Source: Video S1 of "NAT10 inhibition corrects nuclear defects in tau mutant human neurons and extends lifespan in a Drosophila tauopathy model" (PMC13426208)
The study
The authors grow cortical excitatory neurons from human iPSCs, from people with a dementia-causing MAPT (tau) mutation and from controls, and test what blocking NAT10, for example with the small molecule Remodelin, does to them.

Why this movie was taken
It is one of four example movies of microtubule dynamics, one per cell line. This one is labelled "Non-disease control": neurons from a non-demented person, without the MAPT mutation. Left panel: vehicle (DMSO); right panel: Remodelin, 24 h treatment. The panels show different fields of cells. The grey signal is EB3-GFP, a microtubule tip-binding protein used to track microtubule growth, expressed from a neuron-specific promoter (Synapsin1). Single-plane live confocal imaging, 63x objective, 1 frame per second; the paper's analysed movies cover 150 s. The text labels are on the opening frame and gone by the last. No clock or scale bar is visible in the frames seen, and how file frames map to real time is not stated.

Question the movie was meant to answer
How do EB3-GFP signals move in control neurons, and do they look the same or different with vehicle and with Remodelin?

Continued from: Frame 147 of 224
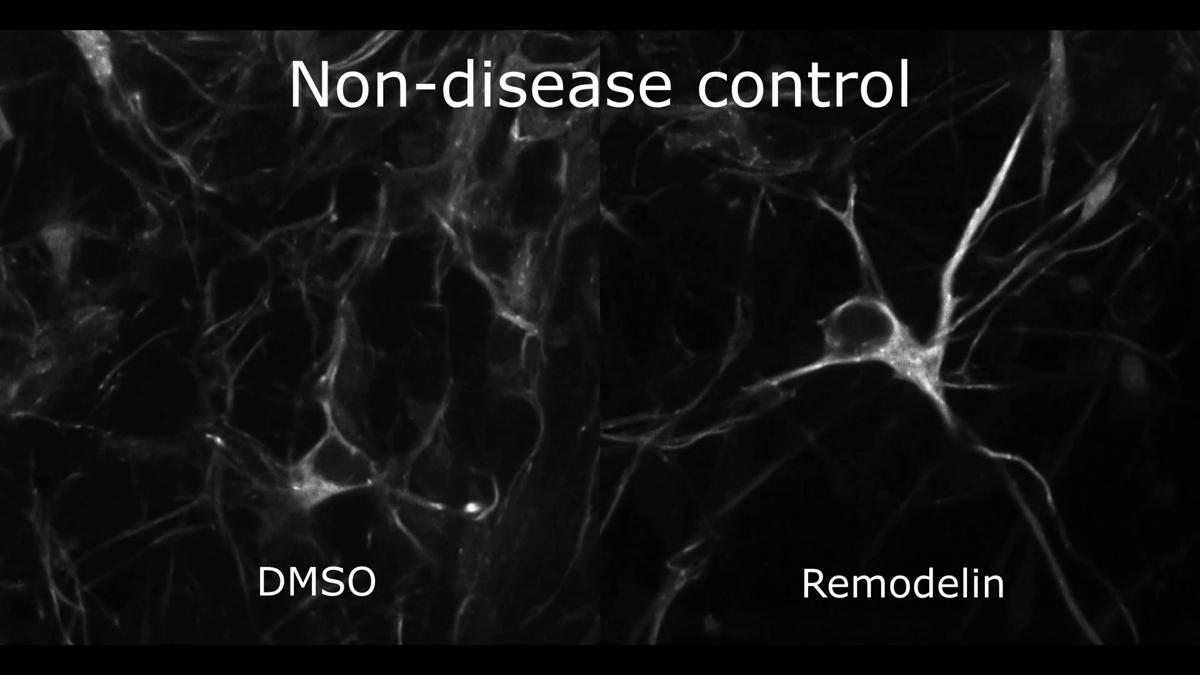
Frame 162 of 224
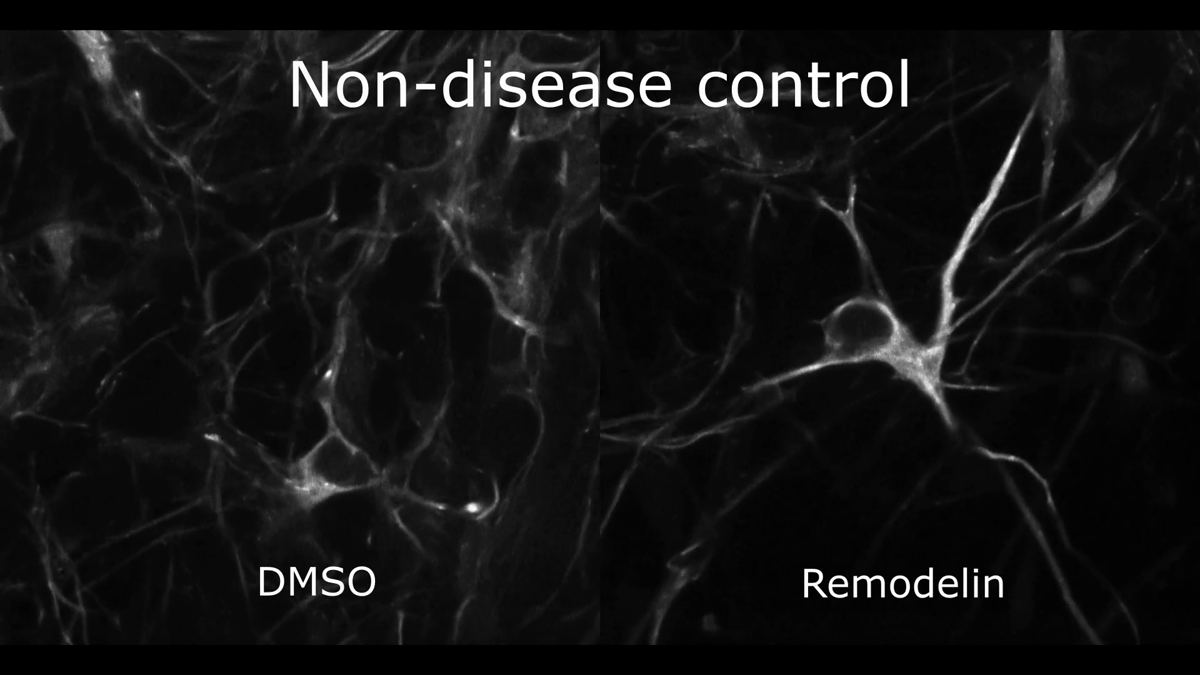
A bright plus end moves slowly outward on the vehicle neuron's ascending process. It is the sharp point above the soma: over roughly 10 s it advances along the process by only a little more than its own width, slow enough to look stationary. A bundle held in focus would not progress along the axis in this way. Another bright region on the same process moves toward the soma, so ends of opposite polarity are approaching each other. On the thin neurite beside the soma, outward comets again collect near the end of the visible stretch. The intense spot on the other process remains anchored.

In the Remodelin-treated neuron, the soma grain becomes finer, but growth has not stopped. Comets continue outward in the thick ascending process, the right arm of the fork and the distal stretch of the descending process, while other comets on that stretch run back toward the soma. The smoother soma therefore probably reflects how its crowded ends overlap in this thin plane. Neither arbor extends or retracts.

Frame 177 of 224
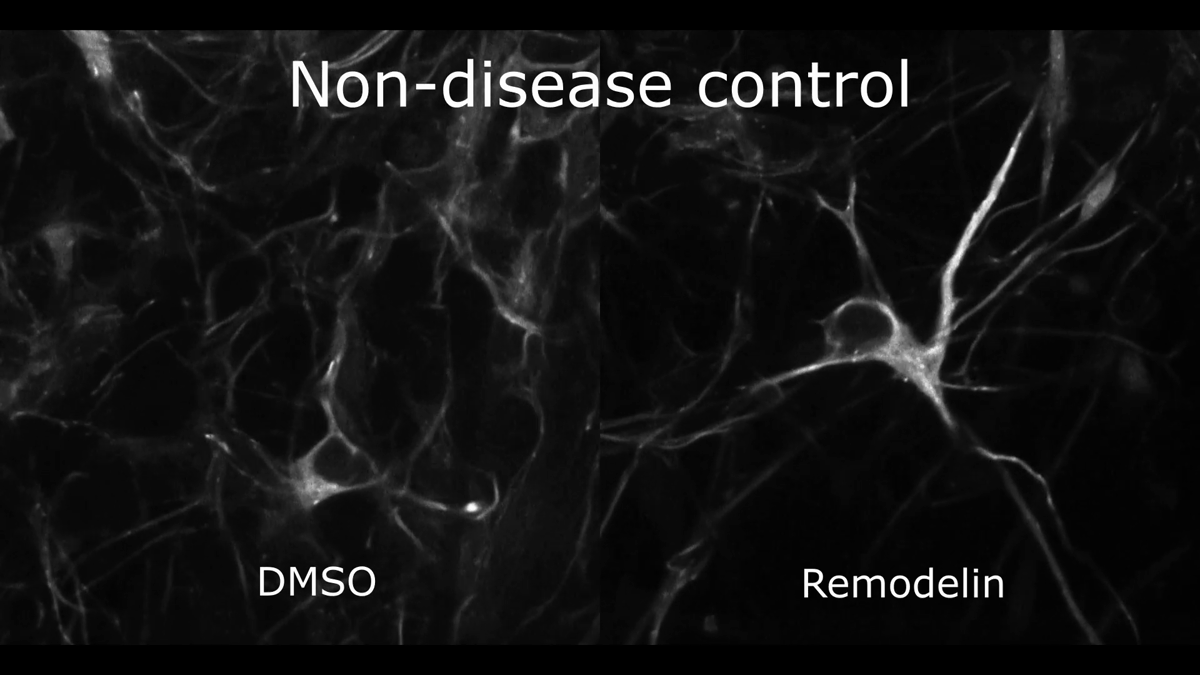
The plus end on the vehicle neuron's ascending process speeds outward and draws its EB3 signal into a streak along the process. Its brightest part advances by around 8 to 9 display pixels in about 10 s, more than in the preceding interval, while another comet moves along the same process toward the soma. The two are now close, so the streak is partly two ends of opposite direction beginning to overlap. This supports mixed polarity in the process, as in dendrites of other human iPSC-derived neurons [PMC11699562]. The intense spot on the other process stays anchored.

In the Remodelin-treated neuron, small points are again clearer in the soma. Comets also leave the junction of the fork into its right arm and advance along the thick ascending process, and one runs toward the soma in the distal descending process. Growth continues at a slower typical pace than in the vehicle field, with the processes holding. Because these are different cells in different fields, the difference in pace cannot yet be assigned to Remodelin.

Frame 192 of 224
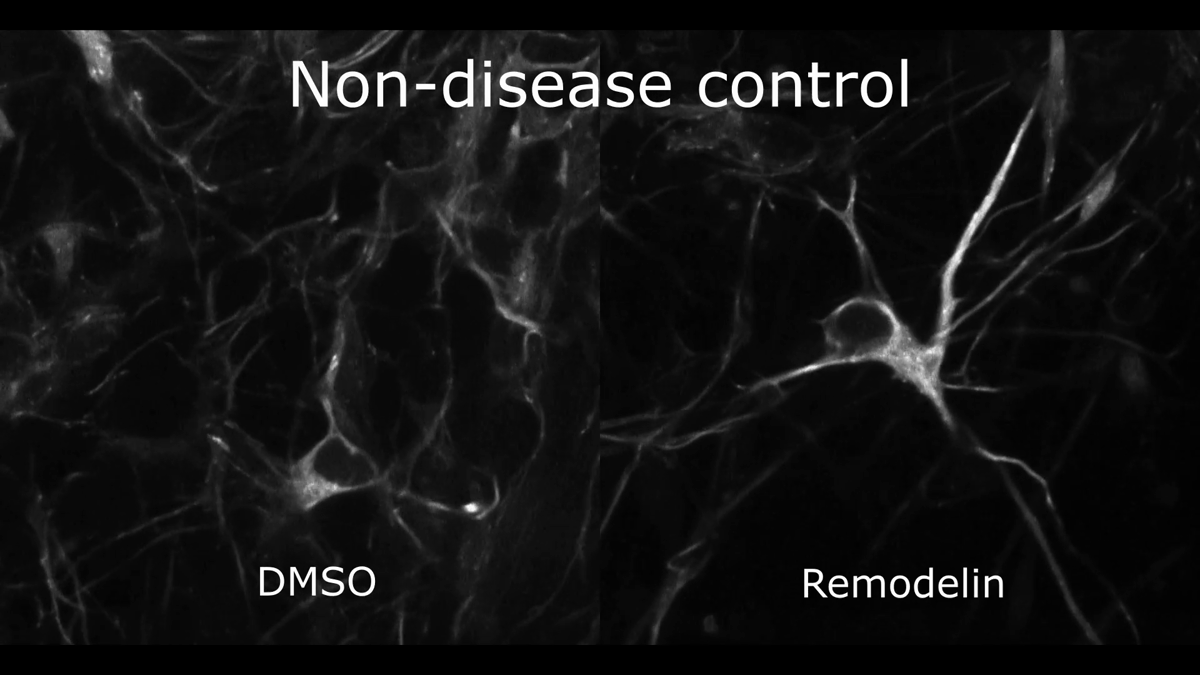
Two plus ends of opposite direction meet on the vehicle neuron's ascending process. The outward comet continues, though more slowly than just before, while the inward one passes over the same stretch, and their overlap makes the EB3 streak broad and soft. This is why it seems to linger: it contains two moving ends, not one fixed bundle. On the thin neurite beside the soma, an outward comet reaches the end of the visible stretch, where earlier ones also stopped, so that segment keeps its place although the microtubule ends in it change. The intense spot remains anchored.

In the Remodelin-treated neuron, the soma's small points blend into a finer grain again, a reversible change in a crowded region. In the fork, EB3 at the junction has moved slowly into the base of the right arm, and other ends advance along that arm and the stem, so the arm's changing brightness comes from ends moving through it. A slow comet also continues outward in the thick ascending process. The main processes hold under both conditions.

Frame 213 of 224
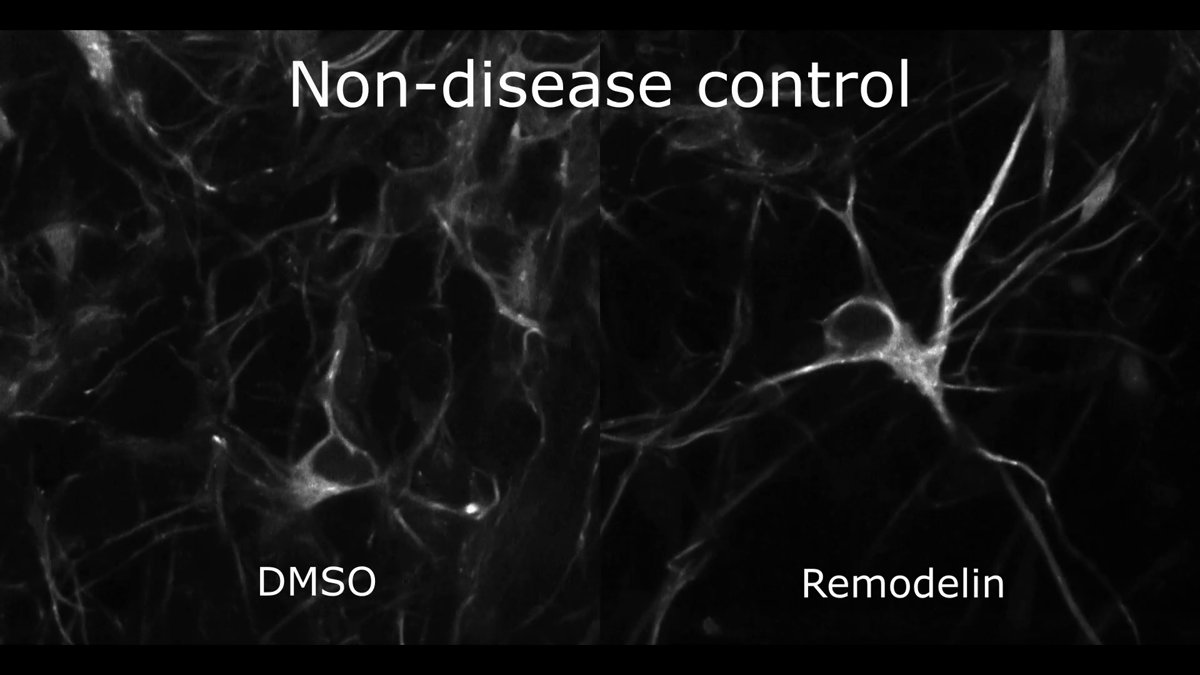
Plus ends now leave the crowded soma of the Remodelin-treated neuron along visible paths. Points that stand out between the soma and the base of the thick ascending process make short, directed runs toward and into that process, and another moves along the lower soma edge toward the neck. Each covers only a few times its own width, and no end can be followed from deep in the soma to the distal process, but the movement shows that these points are growing ends and not just bundles sharpening in the focal plane. The arbor itself is unchanged.

On the vehicle neuron's ascending process, the two comets that met have separated, the outward one ending farther from the soma and the inward one nearer to it, so the bright stretch narrows again. On the thin neurite beside the soma, further comets arrive from the soma side and collect at the end, leaving a compact point. Repeated arrivals at one tip suggest a local limit to growth, such as the end of the neurite or a place where it leaves focus. The intense spot stays anchored.

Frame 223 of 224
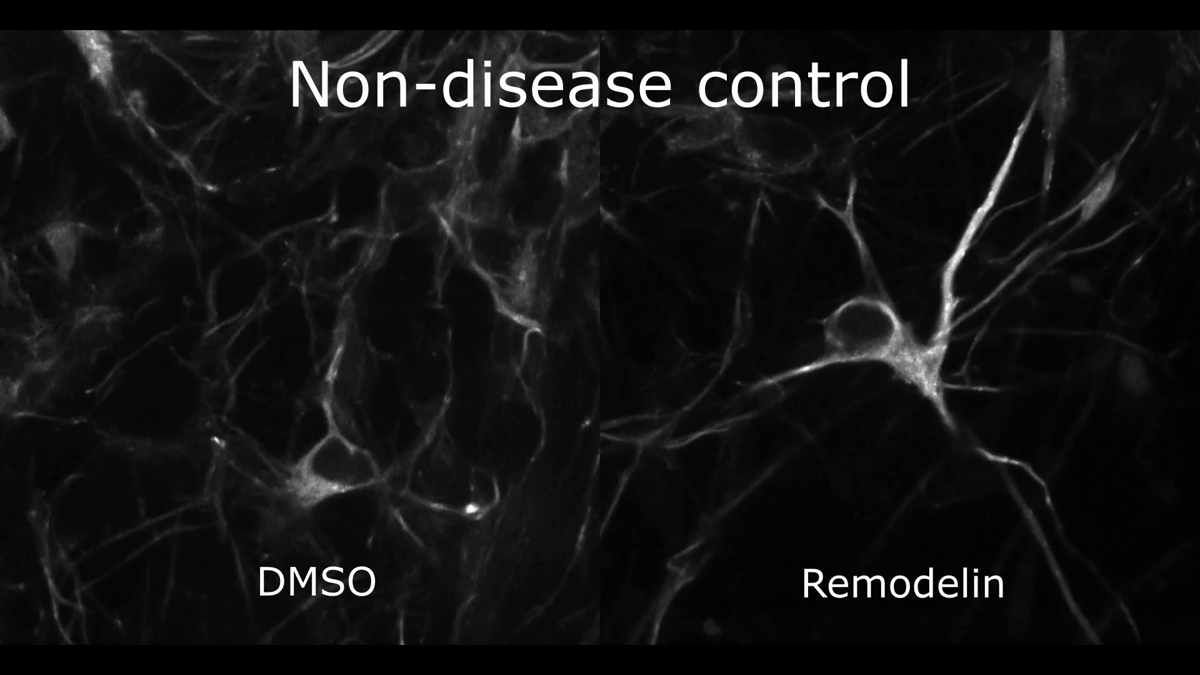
Microtubule growth is still visible in both arbors at the end. In the Remodelin-treated neuron, points lose some contrast, yet ends keep moving from the soma edge toward the thick ascending process and along its base, which supports growth from the crowded soma into that process. In the vehicle neuron, the outward comet continues along the ascending process and outward comets keep arriving at the bright end of the thin neurite beside the soma. The intense spot remains anchored, with total signal little changed since the start.

Across the movie, both arbors keep their form while hundreds of short plus-end runs in the vehicle field, and somewhat fewer in the treated field, pass through them. The typical treated comet is about a quarter to a third slower on the shared display scale. Remodelin therefore does not stop microtubule growth or collapse the array in this field. Whether it slows growth cannot be decided: the fields differ in cells, neurite density and brightness, and true magnification is not shown. Comparing many cells would be needed.

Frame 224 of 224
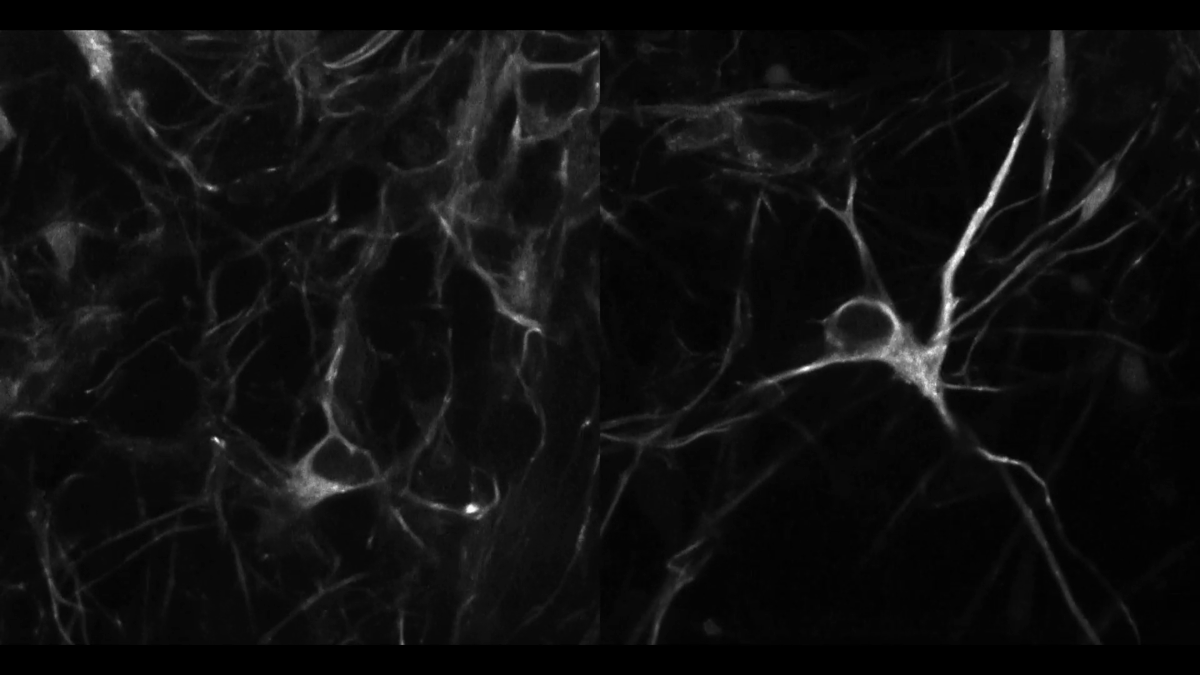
Neither neuron changes in this step because the movie shows the same recorded image twice, only with the lettering gone. Every third file frame repeats the one before it, leaving 149 distinct images that match about 150 s at one image per second. No biological time passes here, so the lack of movement says nothing about whether growth has paused.

With the title gone, more of both cultures can be seen: additional neurites cross the upper vehicle field, and long, dim processes run beside the treated neuron's faint neighbour. These were hidden by the lettering and are not new growth. The overall reading stands: plus ends keep growing through persistent arbors in both conditions, with no obvious microtubule collapse under Remodelin. The treated comets are slower in this pair of fields, but the cause of that difference is left unresolved.

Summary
Human cortical neurons keep their neurites supplied with microtubules that grow by adding GTP-tubulin at plus ends. EB3 binds the fresh lattice behind each growing end and leaves as it matures, so an arbor can hold its form while its microtubules turn over. This movie shows that happening. Every third file frame is a repeat, so the 224 frames hold 149 distinct images, about 150 s at the stated one image per second.

From frame 1 to 224, the main processes neither extend nor retract in either condition, while EB3 comets travel inside them. In the vehicle neuron, comets on the thin neurite beside the soma all run outward and repeatedly end at one site. On the ascending process they run both ways, and two opposite comets meet between about frames 177 and 192. In the Remodelin-treated neuron, comets creep outward along the fork (one arm, frames 1–121), through the soma's neck (about frames 66–145) and from the soma toward the thick ascending process (frames 181–223). The distal descending process carries both directions. Opposite movements in one field cannot be focus drift. The intense spot on a vehicle process is different: it stays anchored with nearly constant signal.

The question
EB3-GFP moves as directed comets in both conditions, so 24 h of Remodelin neither stops plus-end growth nor collapses the array here. The two fields do not look identical. Directed runs number about 460 with vehicle and 150 with Remodelin, and the median speed is about 0.65 against 0.47 display pixels per second, or 28% lower. The speed difference holds at different detection settings. The number depends on how many neurites fill each field and on contrast against bright processes, so it is not a growth frequency.

The slower pace cannot be credited to the drug. There is one field per condition, no scale bar, and no proof of equal magnification or neurite type. In the companion movies of the other cell lines, the same measure is lower with Remodelin in two pairs and higher in one, so fields vary by themselves. The treated neuron's brighter, thicker processes are present from frame 1 and could reflect expression, focus or choice of cell.

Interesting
1. *Different microtubule orientations in one neuron.* The vehicle thin neurite shows only outward growth and the ascending process shows both directions. In other human iPSC-derived neurons, axons have one direction and dendrites both [PMC11699562], so the ascending process is probably a dendrite and the thin neurite could be an axon. Confidence in the directions is high, in the identities low. Axon initial segment and MAP2 staining after imaging would test it.

2. *Repeated stopping at one site.* Several outward comets end at the same bright segment of that thin neurite (frames 1–223). It could be a tip, a barrier to growth or a place where the neurite leaves focus. Confidence in repeated arrival is high, in the cause low. Fast volumetric imaging with a membrane marker would separate these.

3. *Anchored EB3-rich spot.* A vehicle process holds an intense spot beside a curved neurite throughout, while comets move on the process around it. It could be a swelling, an EB3 aggregate or a contact between neurites. Its persistence is certain; its identity is not. Photobleaching recovery and tubulin and membrane markers would test it.

